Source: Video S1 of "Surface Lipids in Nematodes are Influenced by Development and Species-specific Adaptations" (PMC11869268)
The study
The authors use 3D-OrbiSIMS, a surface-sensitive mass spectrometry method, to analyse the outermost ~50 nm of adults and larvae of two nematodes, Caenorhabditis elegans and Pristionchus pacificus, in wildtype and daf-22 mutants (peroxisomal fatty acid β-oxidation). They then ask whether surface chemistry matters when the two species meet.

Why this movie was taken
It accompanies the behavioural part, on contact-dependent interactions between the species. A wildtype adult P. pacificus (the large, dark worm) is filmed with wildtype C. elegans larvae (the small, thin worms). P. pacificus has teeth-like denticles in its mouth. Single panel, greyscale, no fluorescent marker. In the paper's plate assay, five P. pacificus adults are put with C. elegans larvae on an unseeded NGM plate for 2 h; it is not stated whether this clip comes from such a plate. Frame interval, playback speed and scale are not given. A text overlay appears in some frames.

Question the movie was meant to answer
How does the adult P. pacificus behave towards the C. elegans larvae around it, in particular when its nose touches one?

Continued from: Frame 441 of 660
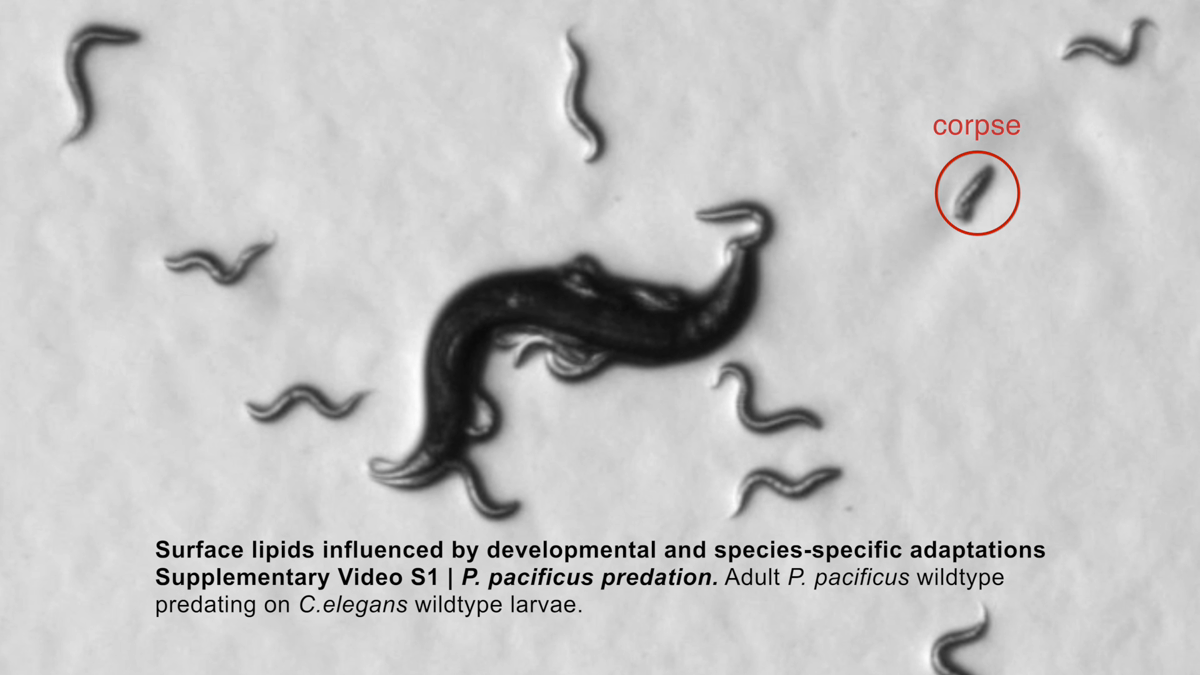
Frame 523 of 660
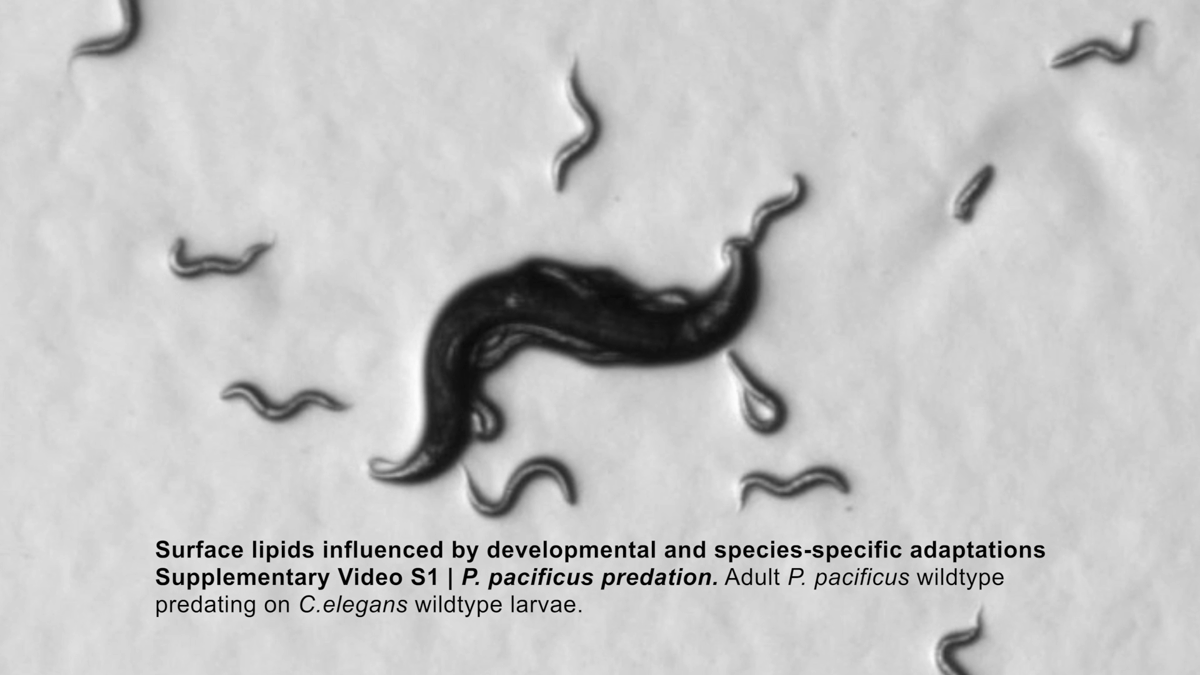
Two larvae in contact with the same adult now have different fates: one leaves its tail freely, while the one at its nose does not get away. The larva beside the tail propagates alternating bends, blunt end leading, until only its slender rear remains near the adult, with no tug or visible wound. The larva at the nose unhooks and extends its front outward, a posture that should carry it forward, yet the length of body beyond the nose stays the same and its thin rear remains hooked over the adult's tip. The adult stays nearly motionless. This contrast favours a mouth grip over general stickiness, although it rests on one larva at each end and no tooth is visible.

Near the adult's outer curve, the larva that had been backing up curls its blunt anterior end into a ring and then slides it back beside its tapered tail. In *C. elegans* a touch-evoked reversal is often coupled to such an omega turn, which redirects the animal (PMC6062986). Here the turn brings its front toward the adult, so it is not clearly avoidance of the predator.

Along the lower flank, protruding bodies flatten against the adult, probably drawn in by the water film. The arched body near the tail stays where it is.

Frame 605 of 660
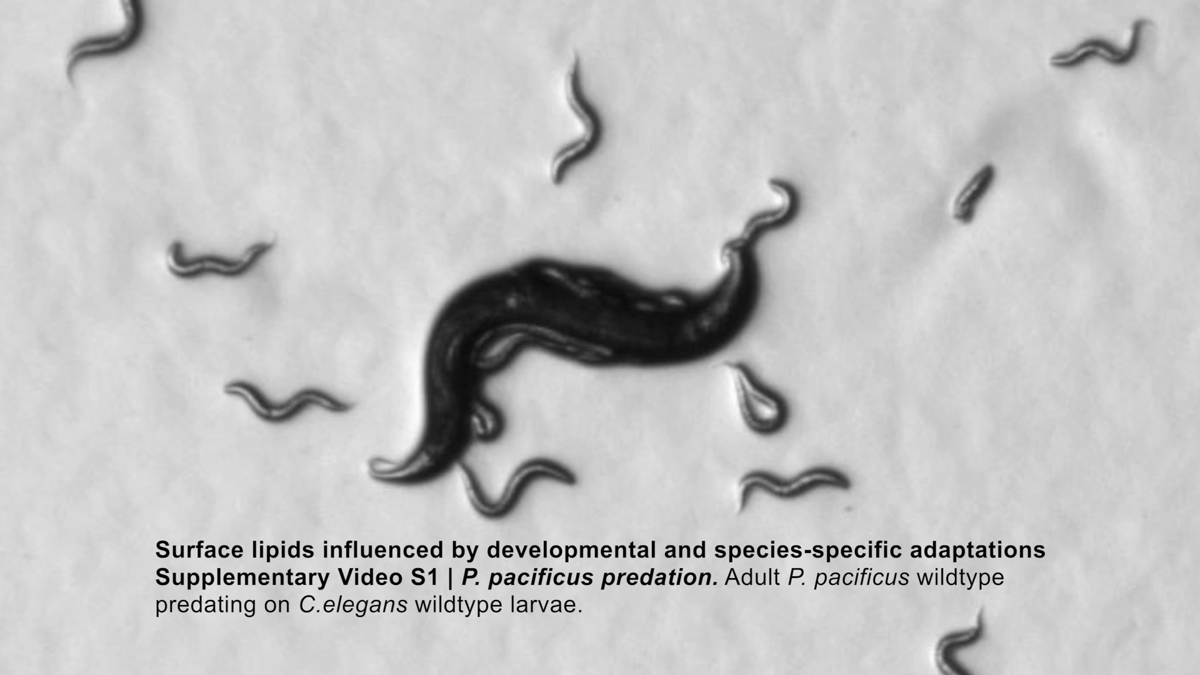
The adult keeps its nose on the same larva, and the only new encounter is a flank touch. The folded larva brings its paired ends up to the adult's outer curve, while the larva below the tail crawls clear with its blunt end leading. The adult turns toward neither; the first touch is on its trunk, so it does not test the nose's response. The larva at the nose bends its front again without slipping free.

From about frame 557, near mid-interval, every moving larva retraces its postures in reverse order: the folded larva withdraws, the crawler slides back toward the adult tail-first, and the larva at the nose undoes its bend before hooking its end back over. Independent animals would not do this together, so the clip is playing backward here, and these apparent retreats should not be read as avoidance, reversal or recapture. The last true state of the predator is therefore the one at mid-interval: nearly still, with a living larva at its nose. No separate strike or fresh wound is visible.

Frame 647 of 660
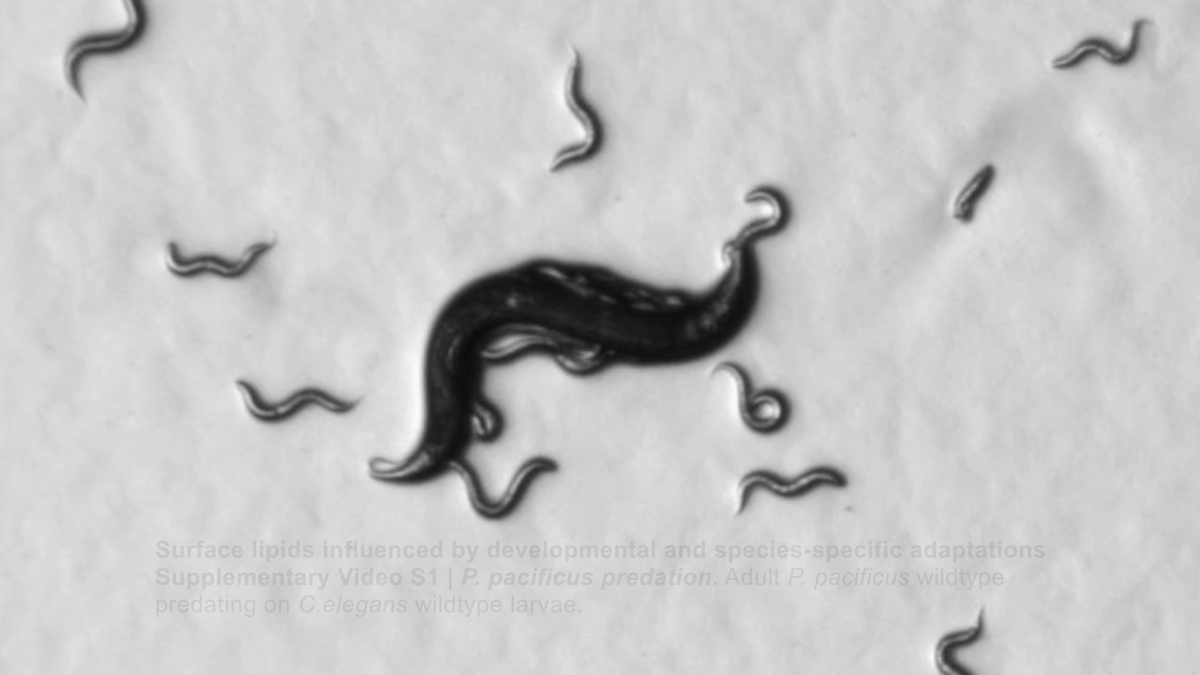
The larvae keep bending while the adult stays put with its nose on the same larva, but the order of their movements is still reversed until about frame 622. The folded larva's paired ends separate, its blunt end curls into a tight ring and its slender tail is left reaching toward the adult. Run forward, this is a coil opening into the fold seen earlier, which still fits an omega-type reorientation. The larva below the tail slips slightly back toward the adult tail-first, the larva at the nose deepens its hook, and a body bulges from the lower flank. None of these changes should be read as recapture or a response to the predator.

All the worms then become still together as the caption fades, so this is a held image rather than paralysis.

The movie as a whole shows the adult's head searching, its nose meeting a larva, and the search ending there, with the living larva kept at the nose while others come and go at the flanks and tail. That sequence is what a bite and hold would produce. The tooth stroke, a puncture and the death of this larva are not seen.

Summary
A predatory nematode must detect prey with its nose, judge it by contact and then bite. In other work, nose contact can start the tooth stroke of *P. pacificus* (PMC12867699), coordinated with pharyngeal pumping (PMC5677172). Only frames 76–557 run in true order: frames 1–75 are the same footage as 77–151 played backward, playback reverses again from 557 to about 622, and the rest is a held image. In true order the adult's head, recognised by a pale pharynx-like tube and bulb, sweeps across both sides (76–141), curls onto a larva at about frame 147 and stays there. Sweeping stops and the adult is nearly still to frame 557, while the larva bends vigorously. More of the larva first reaches past the nose (about 200–250). At about frame 361 its rear springs off the adult's head, leaving it anchored only at the nose. Another larva coils around the adult's tail (251–281) and later crawls off intact. A short, immobile body, present throughout, is labelled a corpse from about frame 351. The real time between frames is unknown.

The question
The movie answers this in part. The adult searches with its head, and when its nose meets a larva it stops and stays on it for about 410 of the 481 frames that run in true order. The larva keeps flexing, yet the length of body beyond the nose changes little from about frame 331 to 557. Contacts at the flank or tail bring no turn or lunge. This fits a bite and hold, as the authors' caption says, but tooth movement, puncture and death of this larva are not seen, and adhesion at the nose is not excluded. The killing of the corpse is not shown. Surface lipids are not tested.

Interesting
First, the larva at the nose is retained while one at the tail leaves (frames 361–557). A mouth grip explains this best. Retention is clear, the grip probable, the puncture a guess from the limp, kinked rear. High-magnification imaging of the teeth, and the same encounter with narrow-mouthed adults that cannot kill, would test it.

Second, the adult commits to one larva while several others lie against its flanks. In other work five adults leave 50–60 corpses in two hours (PMC5677172), so time held on each prey could limit killing. The stillness is clear, but feeding is not resolved. Pharyngeal imaging during the hold, with *daf-22* and wildtype prey, would show whether surface chemistry changes how often touch becomes a hold, or how long it lasts.

Third, a free larva that had crawled away from the adult meets another larva, backs up toward the predator and makes an omega-like turn beside it (frames 301–523). In other work, *C. elegans* escapes from sulfolipids secreted by *P. pacificus* (PMC5859177), so weak avoidance here would be notable. Confidence is low: one animal, and the neighbour's touch probably triggered the reversal. Tracking many larvae near live predators, extracts and blank controls would test it.

